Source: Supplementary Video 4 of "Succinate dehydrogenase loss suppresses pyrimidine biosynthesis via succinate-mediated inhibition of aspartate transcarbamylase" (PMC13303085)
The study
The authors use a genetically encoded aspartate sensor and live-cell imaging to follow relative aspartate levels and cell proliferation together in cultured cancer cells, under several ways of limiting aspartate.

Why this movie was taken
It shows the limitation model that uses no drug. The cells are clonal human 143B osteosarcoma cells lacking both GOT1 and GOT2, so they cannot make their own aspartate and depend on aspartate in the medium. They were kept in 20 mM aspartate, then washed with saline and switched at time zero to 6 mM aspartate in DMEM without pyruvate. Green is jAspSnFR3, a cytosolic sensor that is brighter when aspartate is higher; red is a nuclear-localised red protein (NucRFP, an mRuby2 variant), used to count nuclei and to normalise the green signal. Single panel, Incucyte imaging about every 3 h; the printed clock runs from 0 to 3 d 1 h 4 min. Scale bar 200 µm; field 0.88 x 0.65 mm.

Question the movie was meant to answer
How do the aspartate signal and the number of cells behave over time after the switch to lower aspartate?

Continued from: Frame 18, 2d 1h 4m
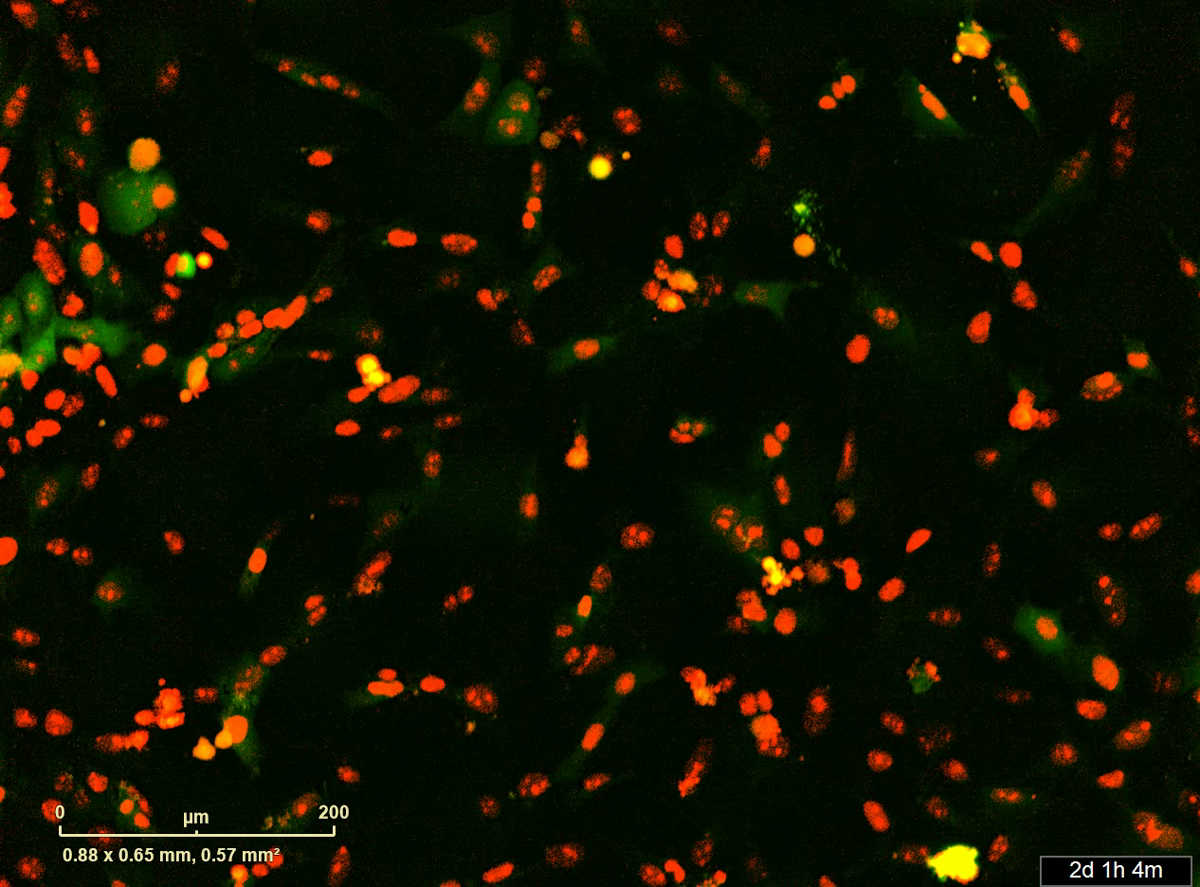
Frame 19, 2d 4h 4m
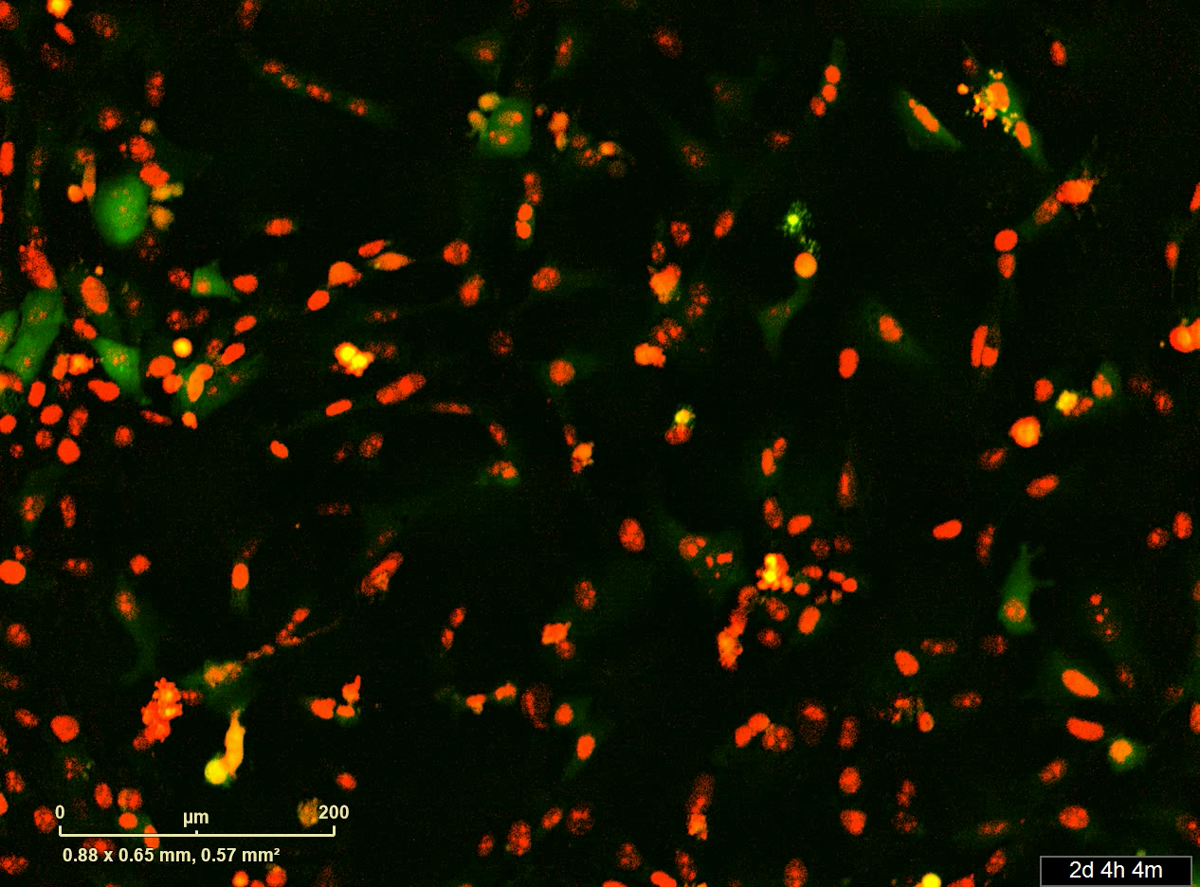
The cells keep losing members to probable apoptosis on low aspartate pools, while the brighter minority stays active. Beside the large, rounded jAspSnFR3-bright cell in the upper left, the smooth round body has given way to several small lobes, probably a dying cell fragmenting, and similar lobes now flank the bright cell at upper centre. The speckled cluster at upper right has scattered into beads over its neighbour, again favouring death. At lower left, one compact body has lengthened and both reporters have intensified beside a round one, more likely contraction or death than refilling.

A compact, sensor-bright cell near the left group has probably re-spread as a small, nucleated polygonal cell, so it was alive. The left group itself loosens, its cells stretching and separating yet staying bright, and the bright cell at right extends protrusions, so cells retaining signal are still motile. Most other cytoplasm remains faint. Paired nuclei persist, but ongoing losses and migration leave net growth unclear.

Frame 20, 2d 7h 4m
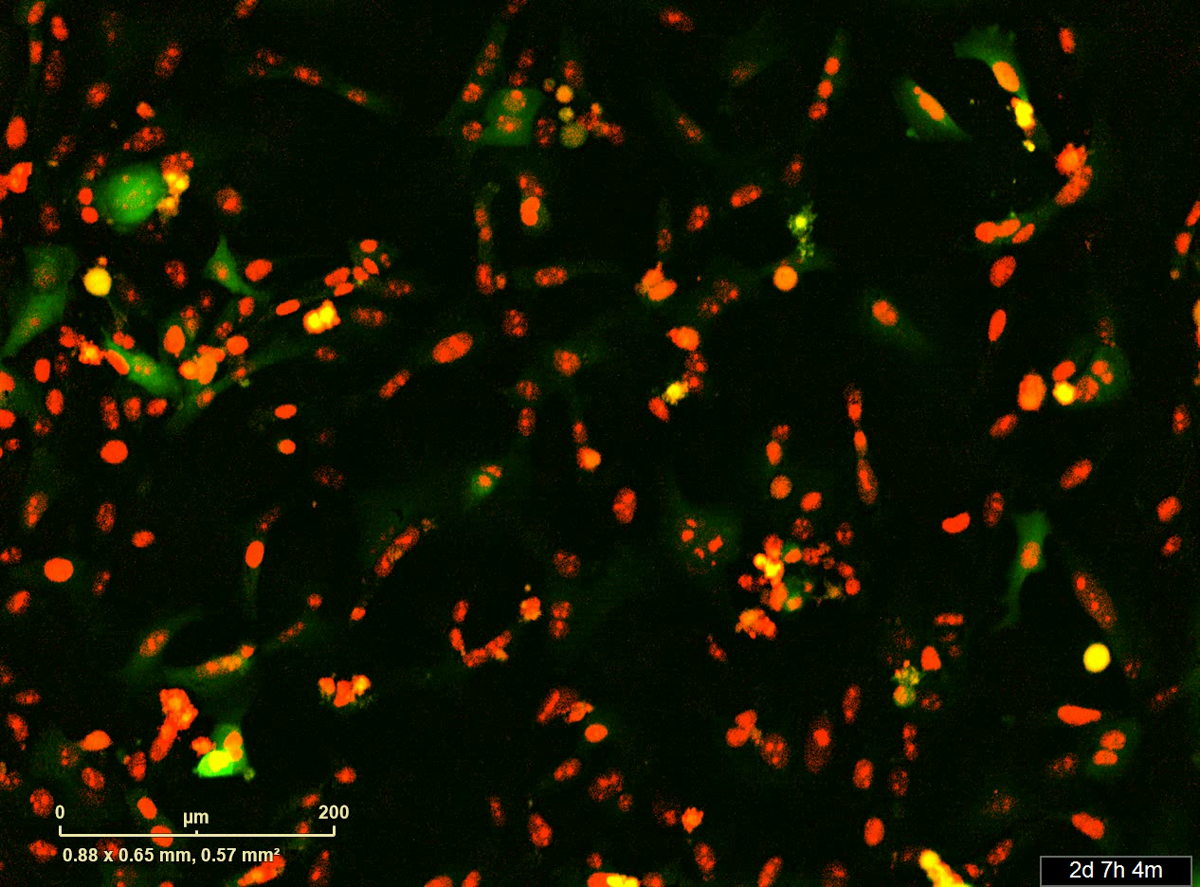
The population still turns over on low aspartate pools, with no general jAspSnFR3 recovery. At lower left, the two contracted bodies have been replaced by a compact, sensor-bright cell with a distinct nucleus and angular, flattened edges. At least one was therefore probably alive and is re-spreading, and its brightness still partly reflects thickness.

Two smooth, round bodies bright in both reporters appear, one beside the left group and one at right. They could be mitotic or dying. Near the left group, a compact, notched nucleus has given way to two, possibly a division.

Deaths probably continue: lobes multiply among the crowded central nuclei, and the sensor-positive fragments at lower right grow brighter and more clustered. At upper right, the beads have gathered into a short chain, while their neighbour extends a broad lamella, so that cell survives. The bright right-hand cell elongates with its nucleus shifted, still motile. Net growth remains unclear.

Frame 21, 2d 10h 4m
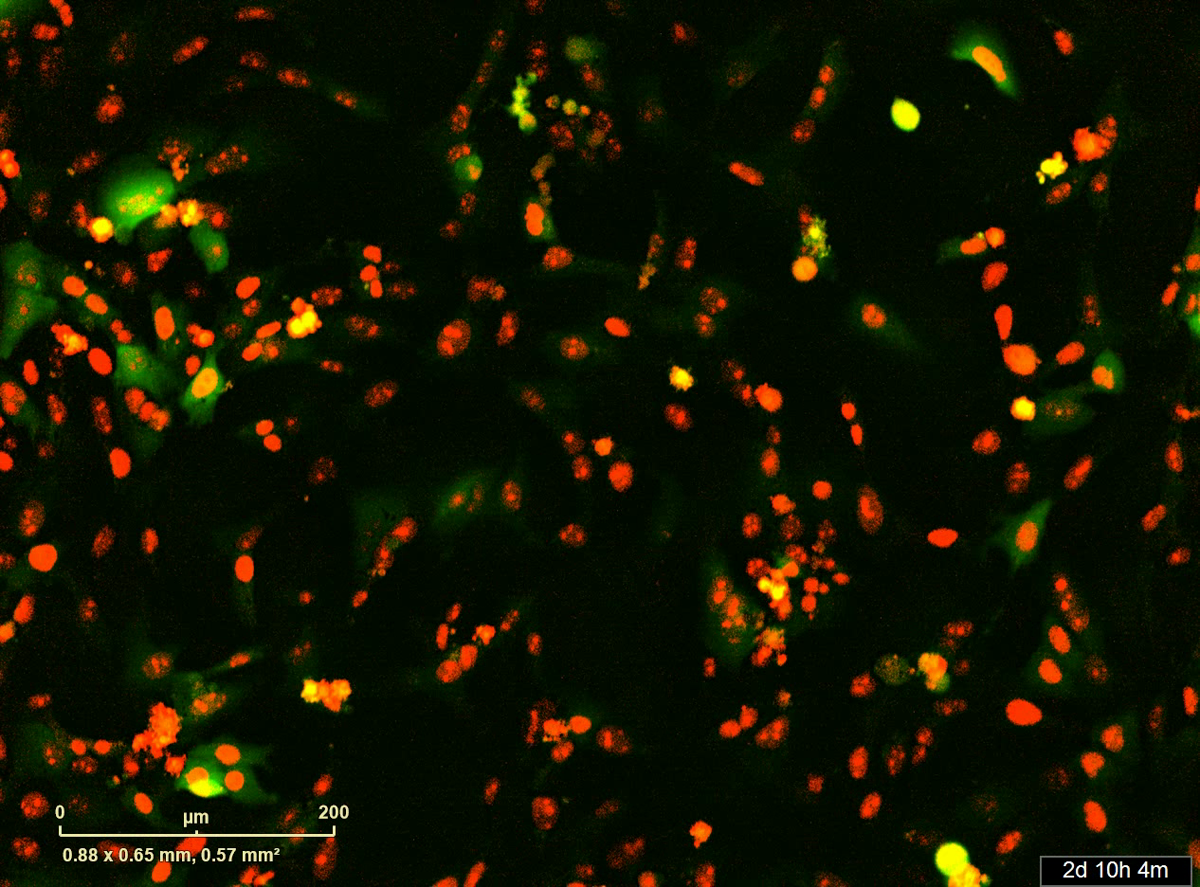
The cells still complete divisions on low aspartate pools. The smooth body at lower right, bright in both reporters at 55 h, has been replaced by two neighbouring nuclei in thin, dim cytoplasm. That body was probably mitotic, and its jAspSnFR3 brightness came largely from thickness. In the upper right, the bright spindle cell has probably rounded into a smooth, intense body, perhaps to divide. The compact cell at lower left has spread around several distinct nuclei, confirming it was alive.

Losses may continue alongside. At upper centre, the broad, sensor-bright cell with two nuclei has probably contracted into the jagged, intense, sensor-positive lobes now in its place. It could be dying or blebbing for a time, and its sudden brightness is better explained by contraction than by refilling; a small, rounded bright cell nearby is probably a neighbour. The lower-right fragment cluster is now a pale, speckled body beside condensed lumps.

The bright right-hand cell has retracted its tail, becoming polygonal. Most other cytoplasm stays faint, so there is no general recovery, and net growth remains unclear.

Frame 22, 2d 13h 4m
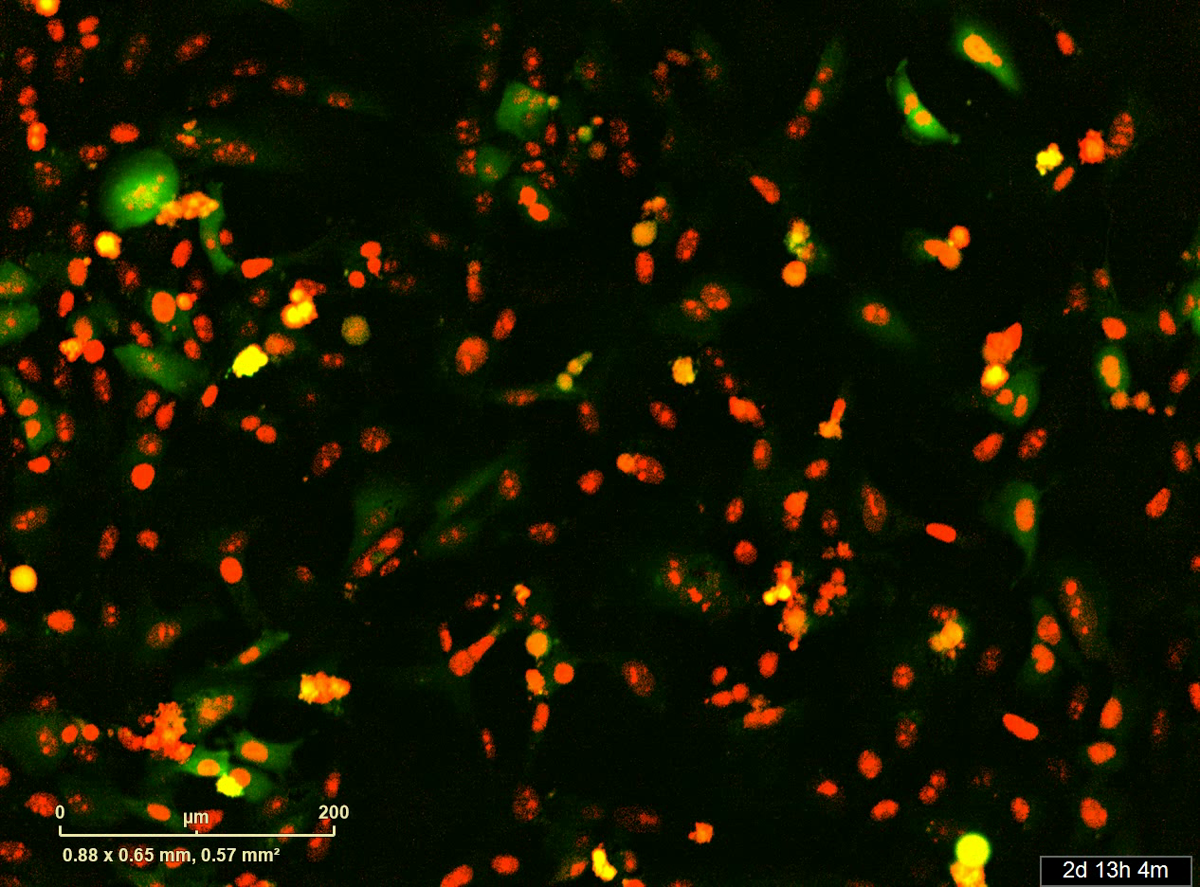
The cells still complete divisions on low aspartate pools. The smooth body at upper right has become a curved, tapered cell with two nuclei, so it was probably mitotic; whether the daughters have separated is unclear. Its jAspSnFR3 dimmed as it flattened, again pointing to thickness rather than refilled aspartate.

At upper centre, a nucleated, polygonal sensor-bright cell now lies where the jagged lobes were, so the contracted cell was probably alive and has re-spread. It holds several NucRFP patches where the broad cell had two round nuclei, which could reflect a division attempt that did not separate daughters. Blebbing alone is weak evidence of death here.

Losses probably continue. Near the left group, a bright, nucleated spread cell is gone and a jagged body intense in both reporters lies close by, most likely that cell contracting. One of two paired nuclei right of centre is now a lobed clump. The smooth body at the lower edge persists unchanged, fitting a condensed remnant better than a quick mitosis.

The right-hand cell extends a tail again. Most other cytoplasm stays faint, and net growth remains unclear.

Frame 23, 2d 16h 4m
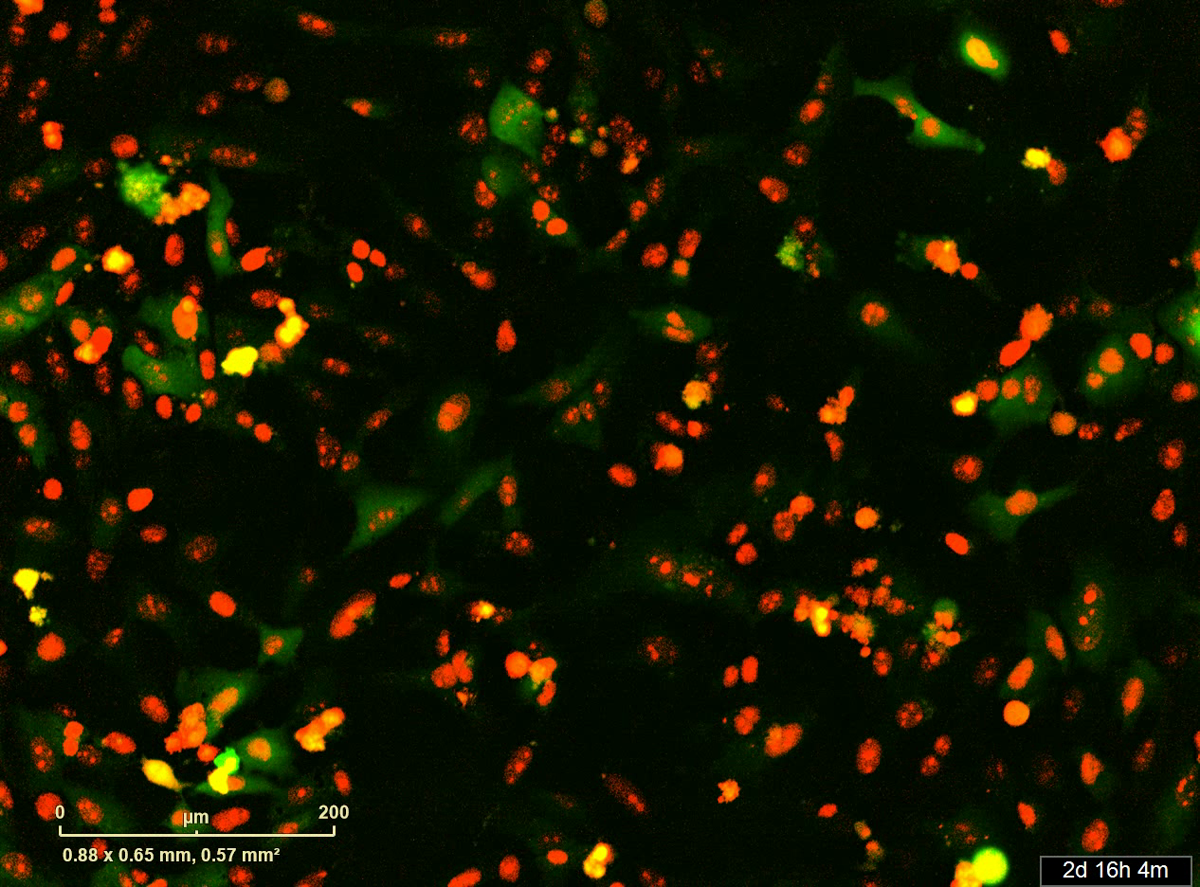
Aspartate pools stay low in most cells while division and death continue. At upper right, the curved cell's two nuclei have moved apart within a longer, flatter and dimmer body, strengthening the case for mitosis, although the daughters may still be joined. At lower right, a smooth round cell filled with NucRFP now lies where there had been an elongated, compact nucleus, so it is probably entering mitosis.

Death reaches the sensor-bright minority too. The large, rounded jAspSnFR3-bright cell at upper left has collapsed into a smaller, granular body, probably dying, so a strong sensor signal does not guarantee survival. At the left edge, the smooth round body is now lobed, with a separate fragment below, more like death than mitosis. The jagged body near the left group persists, fitting a condensed remnant.

The right-hand cell swings its tail in a new direction, and a neighbouring two-nucleus cell spreads further, so survivors remain motile. Net growth over three hours is unclear.

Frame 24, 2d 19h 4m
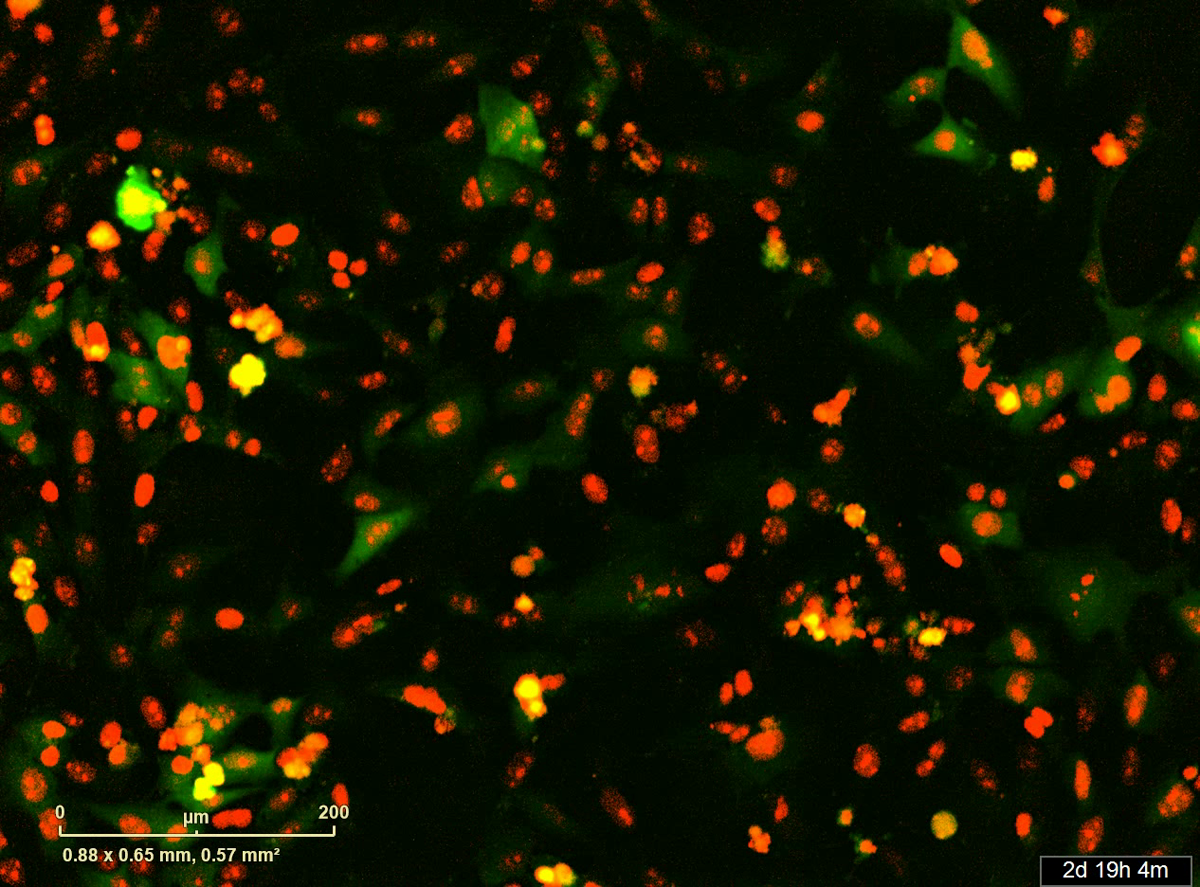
The cells still finish divisions on low aspartate pools, while the dying ones condense further. At upper right, the two nuclei that had been moving apart now sit in separate cell bodies with a clear gap between them, so that division has probably completed, although thin contacts may remain. The compact, bright cell next to them has spread into a longer, dimmer spindle, so its brightness was at least partly thickness.

At lower right, the round NucRFP-filled cell has been replaced nearby by a compact, lobed NucRFP body. That is most likely chromatin just parted at the end of mitosis, although its three lobes leave room for an abnormal division or a death.

The collapsed cell at upper left has contracted further and intensified in both reporters, with fragments beside it, more likely condensation than refilling. The smooth body at the lower edge is out of view and may have drifted past the edge; a dim, speckled sphere nearby is probably a separate rounded or dying cell.

The right-hand cell has retracted its tail. Most other cytoplasm stays faint, and net growth is unclear.

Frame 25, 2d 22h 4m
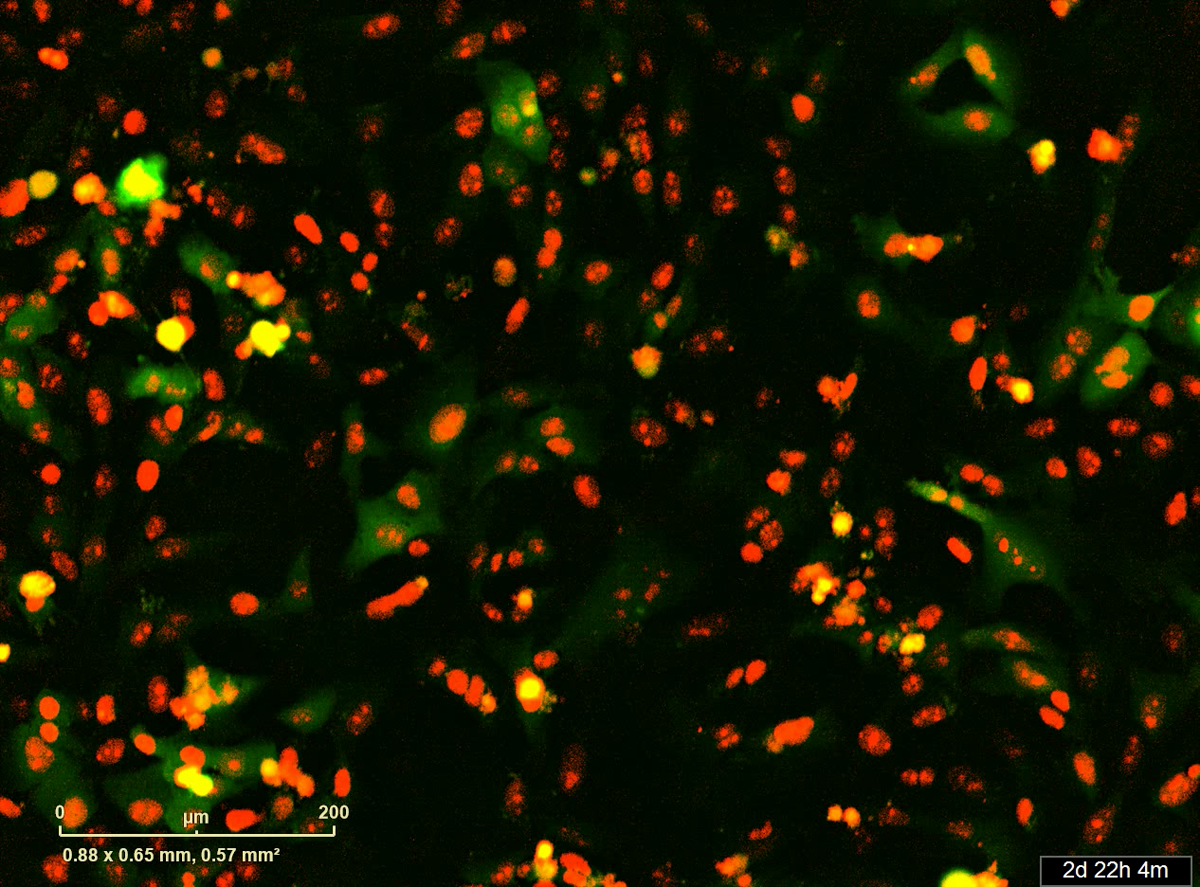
The cells keep dividing and remodelling on low aspartate pools, while some of the brighter minority contracts. In the left group, the sensor-bright cell with the large, dense nucleus has given way to a smooth, compact body intense in both reporters. It has probably rounded up, for mitosis or death, so its gain in jAspSnFR3 signal is better explained by thickness than by refilling. The bright spindle cell nearby has instead broadened into a flat, polygonal body around two nuclei, or two touching cells.

The three-lobed NucRFP body at lower right has become two compact nuclei side by side, so that cell most likely divided. In the upper left, three small nuclei remain grouped but lie slightly apart, perhaps products of a multipolar division.

At upper right, the recently separated daughters and their neighbour have spread into contact around a cell-free gap. The right-hand cell has shortened around a lobed nucleus. Condensed remnants persist, and the intense body is back at the lower edge, so it had only drifted out of view. Most other cytoplasm stays faint, and net growth over three hours remains unclear.

